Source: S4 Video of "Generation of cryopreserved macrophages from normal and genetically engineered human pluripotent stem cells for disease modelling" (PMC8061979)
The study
The authors differentiate human iPSCs, from a healthy male donor line (01279) and isogenic lines engineered with disease-associated mutations, into macrophages. They compare never-frozen ("live") and cryopreserved cells for markers, cytokine release, gene expression and phagocytosis.

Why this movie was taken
It is one of eight phagocytosis movies (four lines, each live or cryopreserved). It shows thawed macrophages homozygous for SNCA A53T (alpha-synuclein, Parkinson's disease model). Cells were plated in 96-well plates at 15,000 per well; after 24 h, pHrodo Red-labelled S. aureus bioparticles were added. Grey is phase contrast; red is pHrodo, which brightens at acidic pH, as in phagolysosomes. Single panel, IncuCyte S3, 10x, one image about every 2 h for 6 days; printed clock from 0d 1h 39m to 6d 0h 0m. Exactly what event the clock's zero marks is not stated. Field 1.75 x 1.29 mm; scale bar 400 µm.

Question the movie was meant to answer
Do thawed SNCA A53T macrophages take up the bioparticles, and how does the red signal behave over time and across cells?

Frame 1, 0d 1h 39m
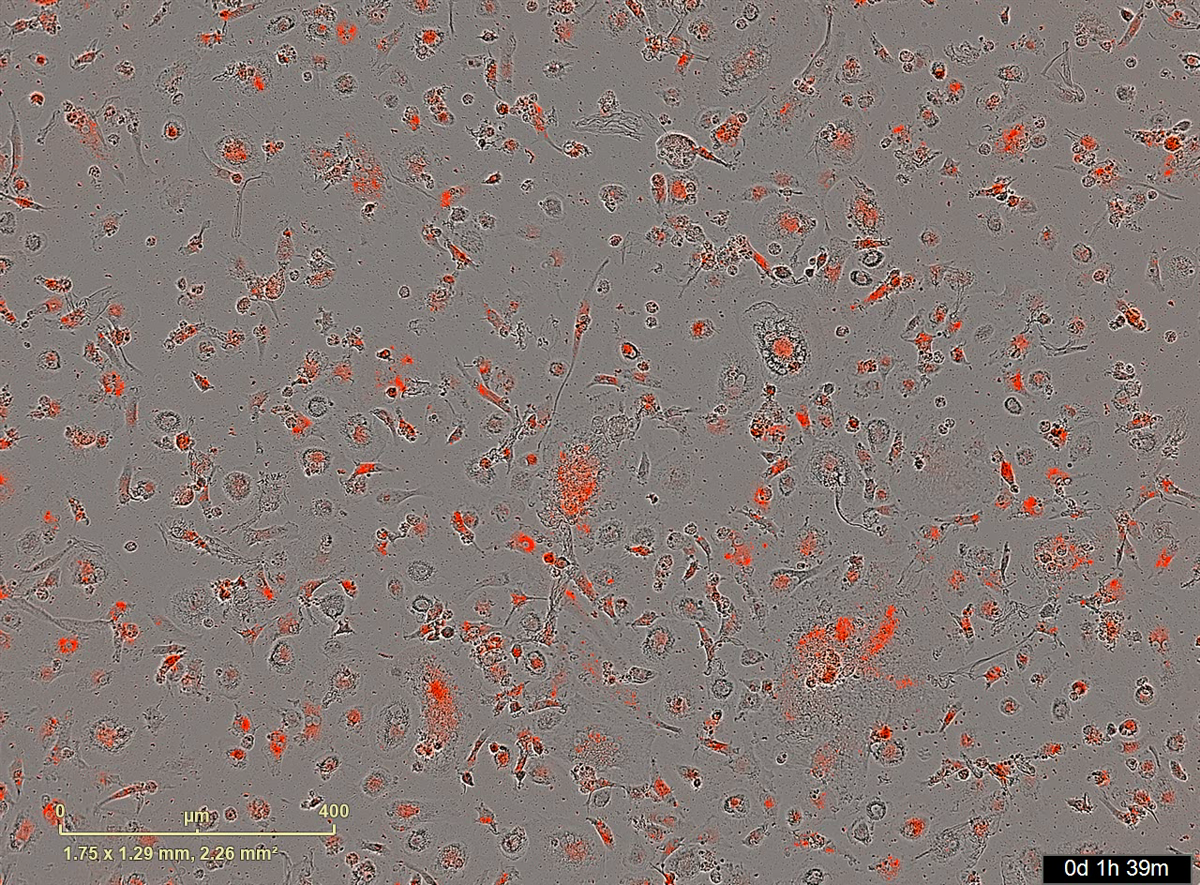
These thawed iPSC-derived macrophages are professional phagocytes. Surface receptors bind a particle, actin pushes membrane around it, and the sealed phagosome fuses with endosomes and lysosomes while V-ATPase pumps in protons. pHrodo on the S. aureus bioparticles brightens as that compartment acidifies, so the signal reports particles that have been both engulfed and acidified, not merely bound. The bioparticles cannot grow, so changes over the coming days should reflect how the cells take up, process and retain this load. Both SNCA alleles carry A53T; alpha-synuclein is linked in other work to vesicle traffic and lysosomal function, but this movie alone has no isogenic control to show a mutation effect.

Uptake is already well under way at 1h 39m. Many cells hold bright pHrodo, while the fine specks between cells, probably free particles, stay dim, as expected at neutral pH. The load is uneven: some small rounded or spindle-shaped cells are packed with signal, neighbours have little, and a few very large, flat, granular cells hold dozens of puncta gathered centrally, where lysosomes usually cluster. Those giants may be fused macrophages, though their nuclei cannot be counted here. Because the clock's zero is undefined, this frame cannot give the time of first uptake.

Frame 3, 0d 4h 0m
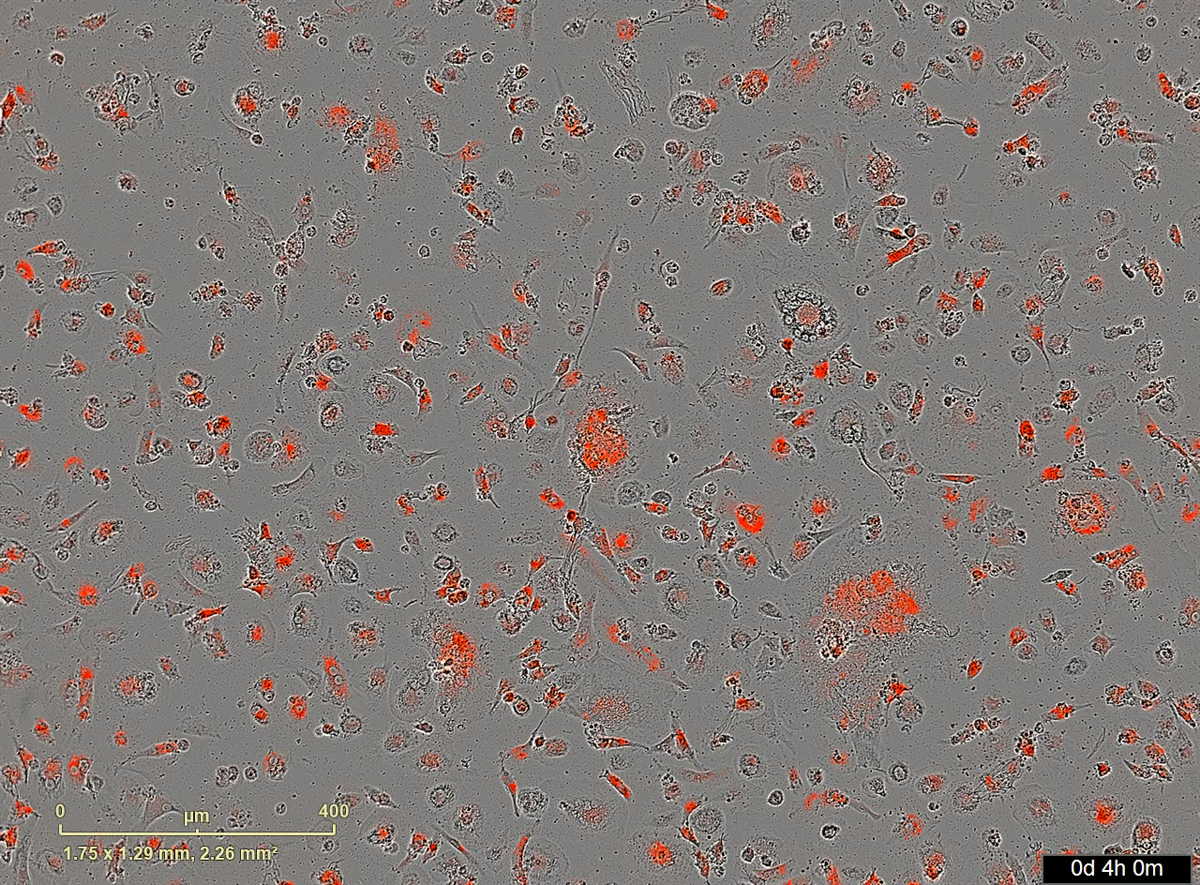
The macrophages are taking up or acidifying more bioparticles, and the largest cells are moving that load inward, as expected when phagosomes mature, fuse with lysosomes and travel along microtubules toward the cell centre. Summed over the field, cell-associated pHrodo rises by roughly a fifth between 1h 39m and 4h, while the faint diffuse glow between cells fades. In the giant flat cells, scattered puncta and streaks at 1h 39m have become broader, denser masses by 4h. A smaller cell between two giants, whose signal was loose and spread out, now appears as a compact, bright body around a pale centre, probably its nucleus. Most of this change comes after 2h.

Crowding of puncta makes a mass look brighter but should not raise the total, so new uptake, further acidification of particles already inside, or both must contribute; these frames cannot separate them. Free specks remain between cells, so particles are probably still available. Loading stays uneven, and several granular, vacuolated cells remain only weakly positive despite sharing the same supply. The small cells rearrange and change shape, consistent with active motility, whereas the giants largely hold their positions once a whole-field shift is discounted.

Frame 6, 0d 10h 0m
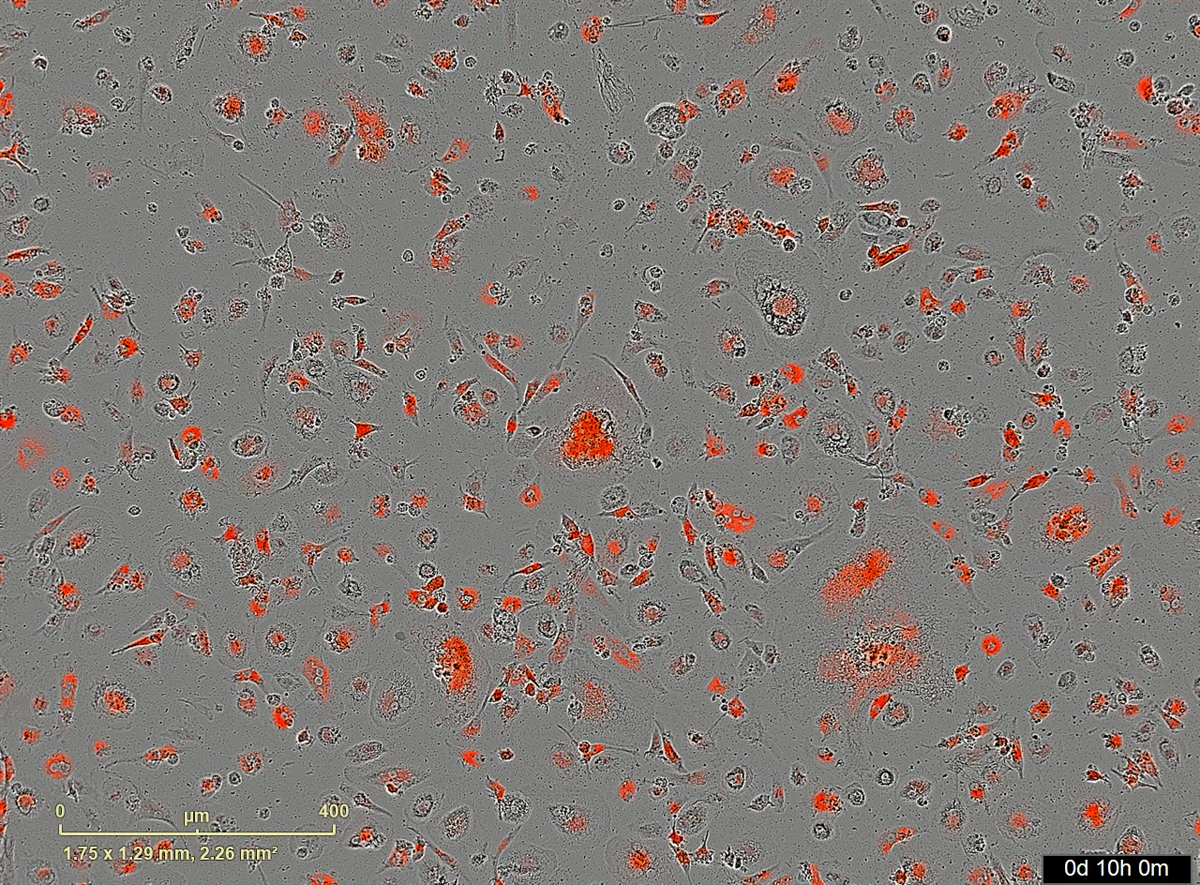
The macrophage population is still gaining acidified load: summed pHrodo rises by about a third between 4h and 10h, nearly all of it by 8h. Continued uptake, continued acidification or both could produce this rise. Within it, the largest cells reorganise their cargo. In the central giant, the broad pHrodo mass of 4h has tightened by 10h into a dense body inside a thin, spread lamella. The lower giant's loose crescent has likewise become a compact oval. Dynein-driven transport of phagolysosomes toward the cell centre, with fusion among them, would probably produce this tightening.

The right-hand giant does the opposite: its nearly continuous mass divides, clearly by 8h, into an elongated patch and another around the granular, vacuolated region, and the two stay apart at 10h. What looked like one giant may be two overlapping cells moving apart, or one multinucleate cell redistributing its vesicles; the borders are too faint to decide.

Smaller cells keep moving and changing shape while retaining signal. The large vacuolated cell elongates yet stays weakly positive, so vacuolation alone does not indicate a heavy acidified load.

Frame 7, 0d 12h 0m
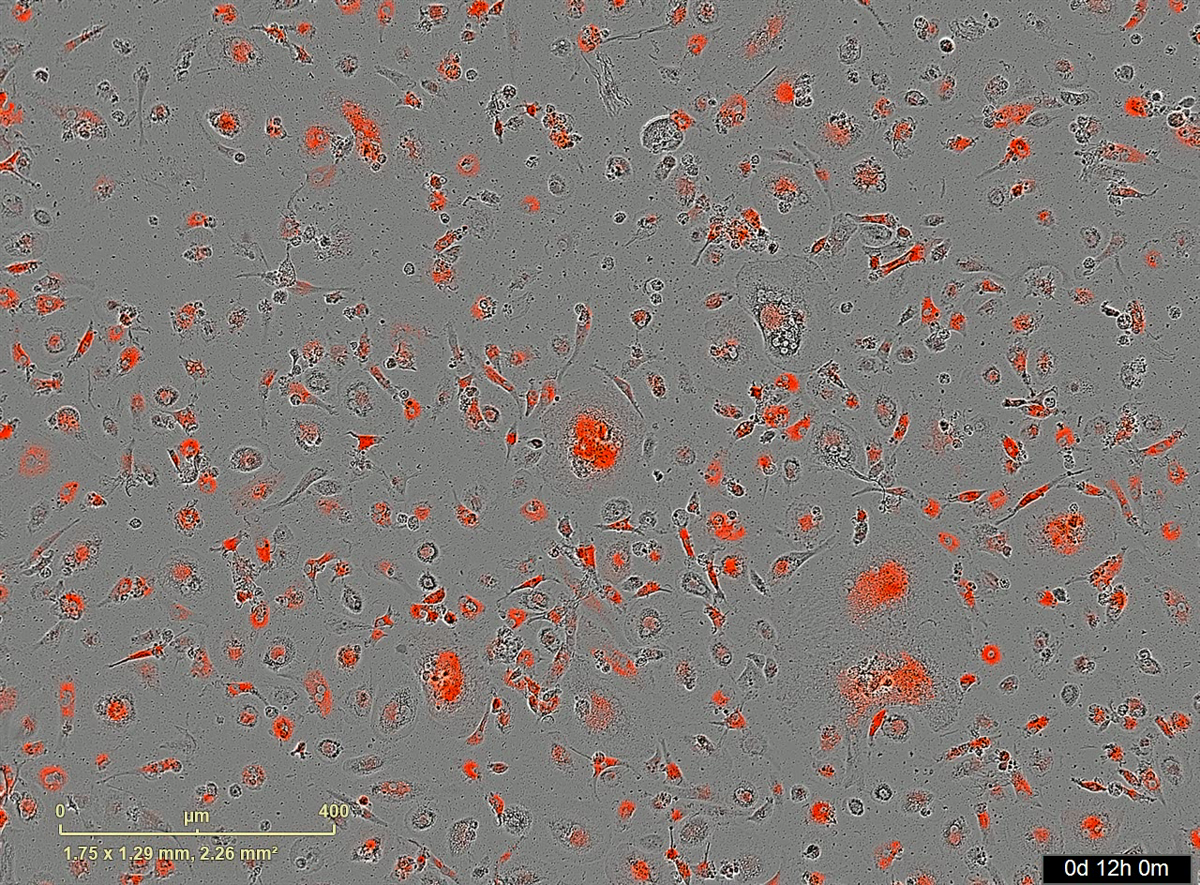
The giant macrophages keep gathering their acidified phagolysosomes, now around separate centres. In the right-hand giant, the upper pHrodo patch draws in from an elongated streak to a rounder mass with a fringe of fine puncta. The lower load, spread in lobes around the vacuolated region at 10h, becomes weighted to one side of it. Each mass probably follows its own microtubule-organising centre. Two cells, or one syncytium with separate nuclear groups, would both fit, because the thin granular cytoplasm around them still shows no clear border.

The large, weakly positive vacuolated cell polarises: its vacuoles crowd toward one end while a broad, thin lamella spreads at the other, so its cytoskeleton remains active despite its low load. Nearby, a loaded spindle cell lengthens its processes, showing that a heavy cargo does not stop shape change. The central and lower giants keep dense cores, and loading across the population stays uneven, with no obvious general loss of signal.

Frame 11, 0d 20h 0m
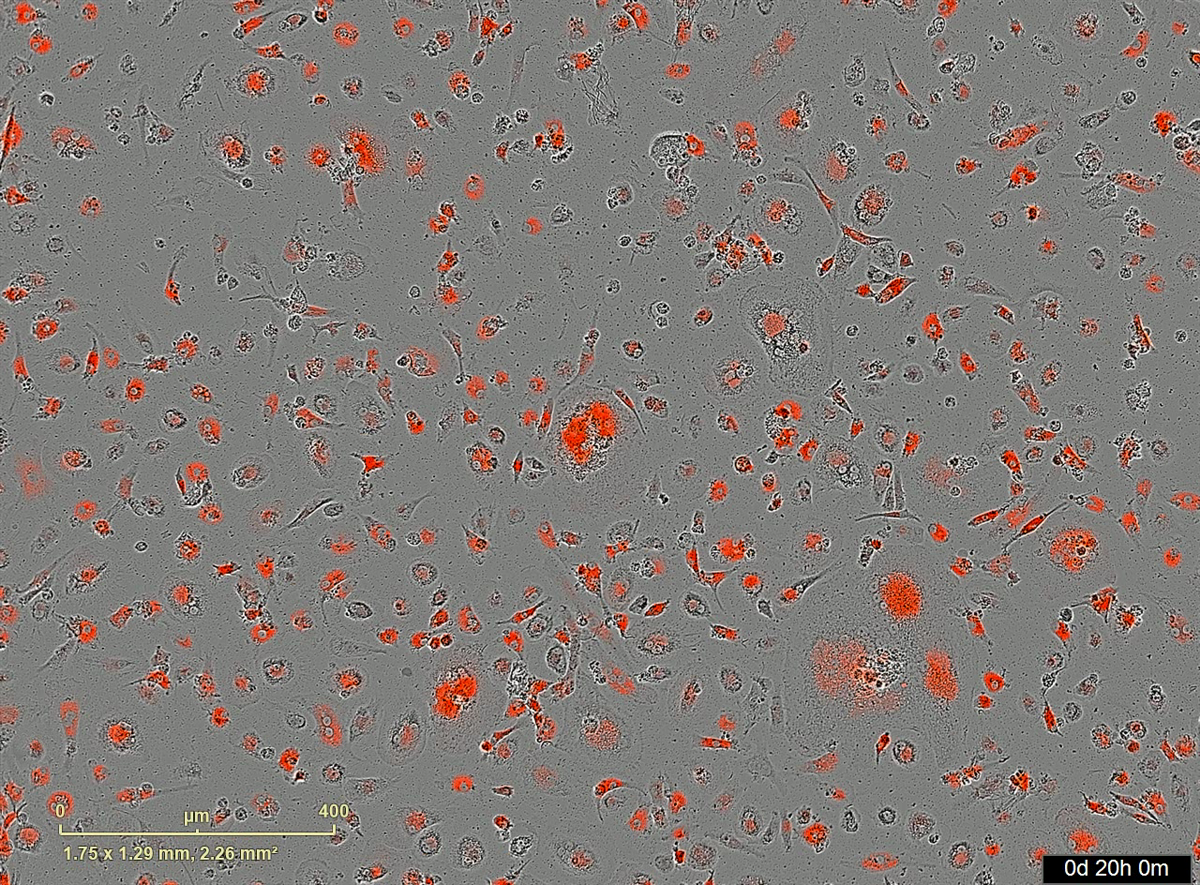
The right-hand giant is still sorting its acidified load, and its lower mass now divides as the upper one did earlier. By 14h the pHrodo around the vacuolated region has two lobes, and by 16h a clear gap separates them. The lobe beside the vacuoles stays loose and granular, while two patches on the far side join into one compact oval between 18h and 20h. The upper mass is already round by 16h and holds that shape. Such gathering fits phagolysosomes being pulled to several microtubule centres. Three masses within one thin granular sheet could mean a multinucleate cell or several overlapping macrophages; the faint borders still cannot settle it.

The central giant's load becomes bilobed beside its vacuoles. The weakly positive vacuolated cell withdraws its tail and spreads out, but its vacuoles stay toward one end with its modest pHrodo load at the other, so its shape was reversible while its internal sorting was not. Small cells keep moving and retain signal. Across the field the earlier rise in pHrodo levels off from about 14h although specks between cells are still plentiful, so either uptake has slowed or it is now balanced by loss of signal.

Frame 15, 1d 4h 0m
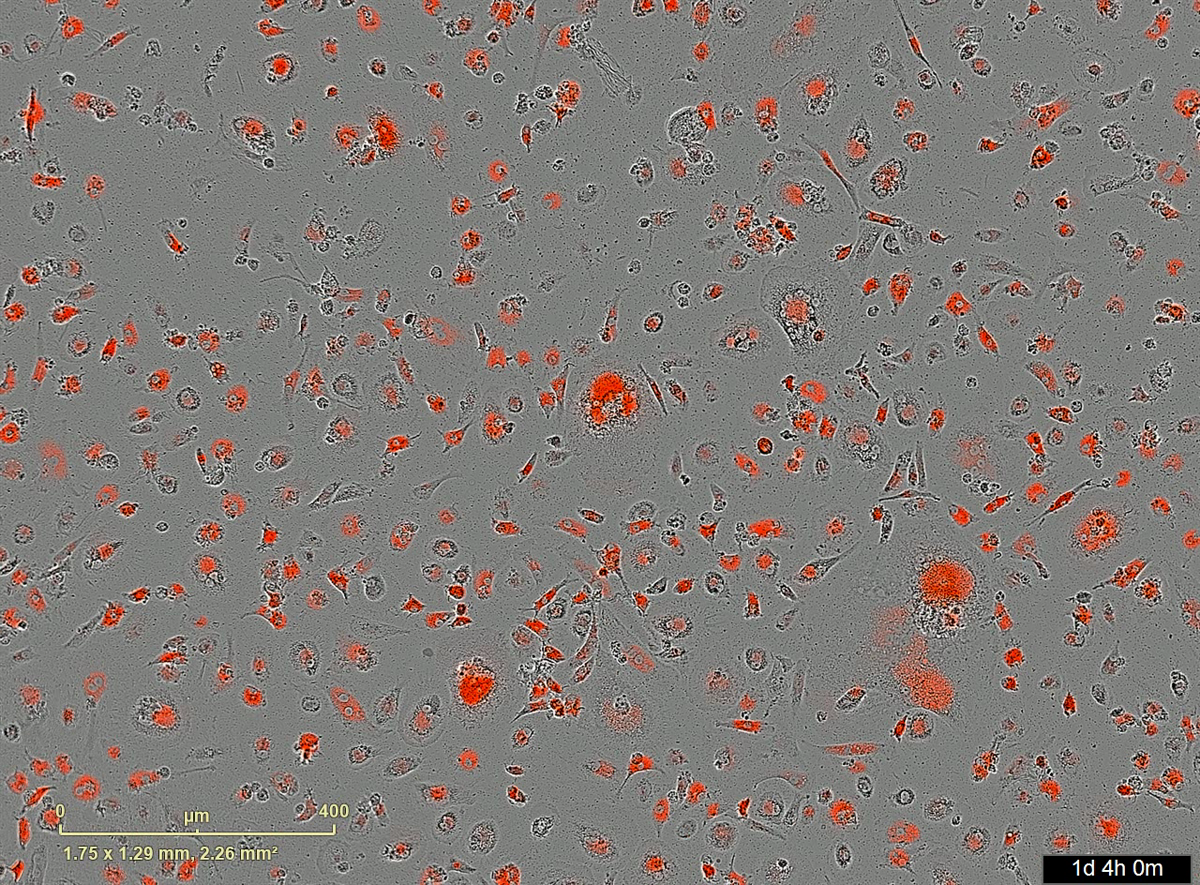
The right-hand giant macrophage reverses its earlier sorting: its three acidified masses are redistributed into two main ones. By 22h the vacuoles shift toward the upper mass, and part of the loose pHrodo lobe bridges to it; by 1d 0h these form one elongated body, which rounds up above the vacuoles by 1d 4h. The rest of the lobe stretches toward the opposite oval and joins it by 1d 2h, leaving a fading remnant. One lobe feeding both neighbours suggests that phagolysosomes travel through shared cytoplasm, probably on microtubules, so a multinucleate cell now seems likelier than separate overlapping macrophages. Cells sliding over one another remain possible, because the borders are still faint.

The central giant's two lobes likewise consolidate into a dense cap beside its vacuoles, so splitting there was temporary too. Smaller cells keep moving with signal retained. With no clear population-wide loss, the cells still hold acidified cargo a day into the record.

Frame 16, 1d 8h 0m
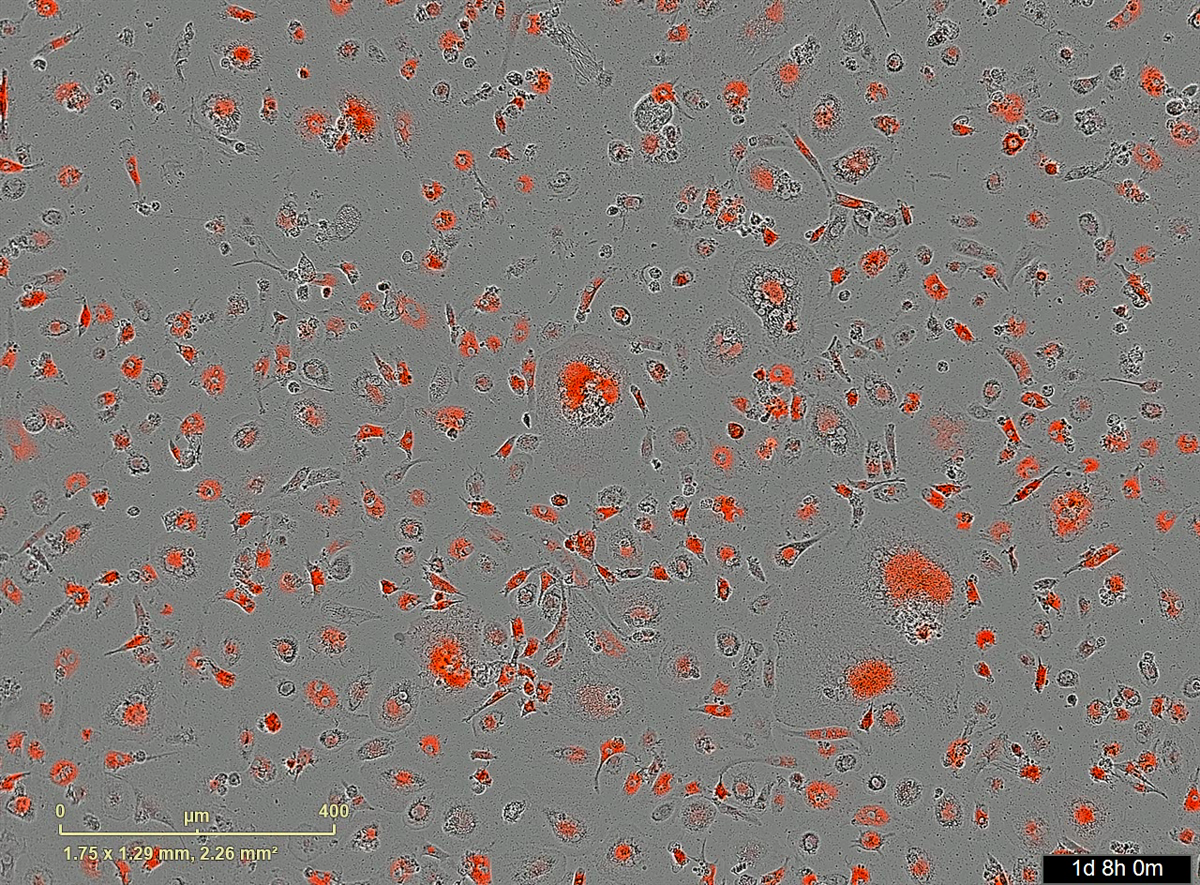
The right-hand giant macrophage settles into the two-pole arrangement it was building at 1d 4h. Its lower pHrodo mass, then an elongated streak with a tail, is now a compact oval lying farther inside the thin sheet, and the faint remnant between the poles is gone. The remnant's vesicles were probably drawn into the masses, though dispersal or loss of signal would look the same. The upper mass broadens into a bean shape above the vacuole cluster, which stays mostly pHrodo-poor apart from one compact bright body inside it. A thin margin now shows along one side of the sheet and spans both poles, adding support for one multinucleate cell, although overlapping cells are still not excluded.

The lower giant makes a new contact: a granular, nearly pHrodo-negative cell or clump that sat among the small loaded macrophages beside it now touches its edge next to the cargo, and the giant's mass becomes more ragged. The central giant's load shifts to one side of its vacuoles with a smaller lobe opposite, so its cap was temporary. Smaller cells move but stay unevenly loaded, with no clear population-wide gain or loss.

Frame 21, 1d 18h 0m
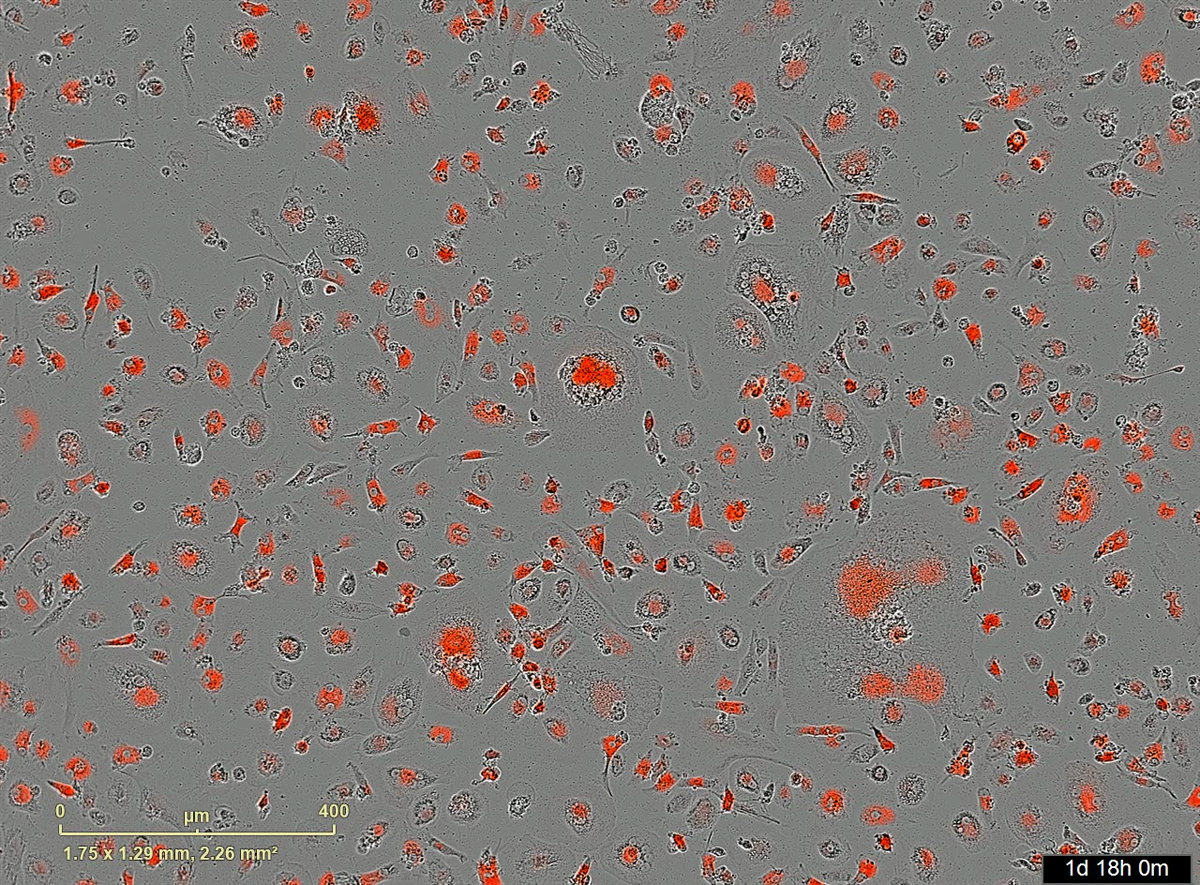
The lower giant macrophage takes the granular, pHrodo-poor neighbour into its own outline. At 1d 10h that body is still a tapering mass attached to the giant's side; by 1d 12h it is no longer outside, and a patch of clear, granular vacuoles now lies within the giant against its cargo. The load then ends as two unequal masses beside these vacuoles. Cell fusion or engulfment would both fit, and crawling on top is not excluded, because no membrane marker reports which occurred. It is the best candidate so far for a giant growing by incorporation.

The right-hand giant loosens its two-pole arrangement. Its upper acidified mass broadens by 1d 12h and splits by 1d 14h into a large lobe and a paler side lobe. Its lower oval stretches into a bar by 1d 12h, then becomes two joined lobes by 1d 18h, while the vacuole cluster stays between the poles. Both loads spread along a similar axis within one sheet whose clearer margin encloses all of them, which favours a multinucleate cell with shifting microtubule centres or nuclei, though the nuclei remain unseen.

The central giant draws its lobes into one dense core ringed by vacuoles between 1d 14h and 1d 18h. Smaller cells keep moving, and many still hold acidified cargo.

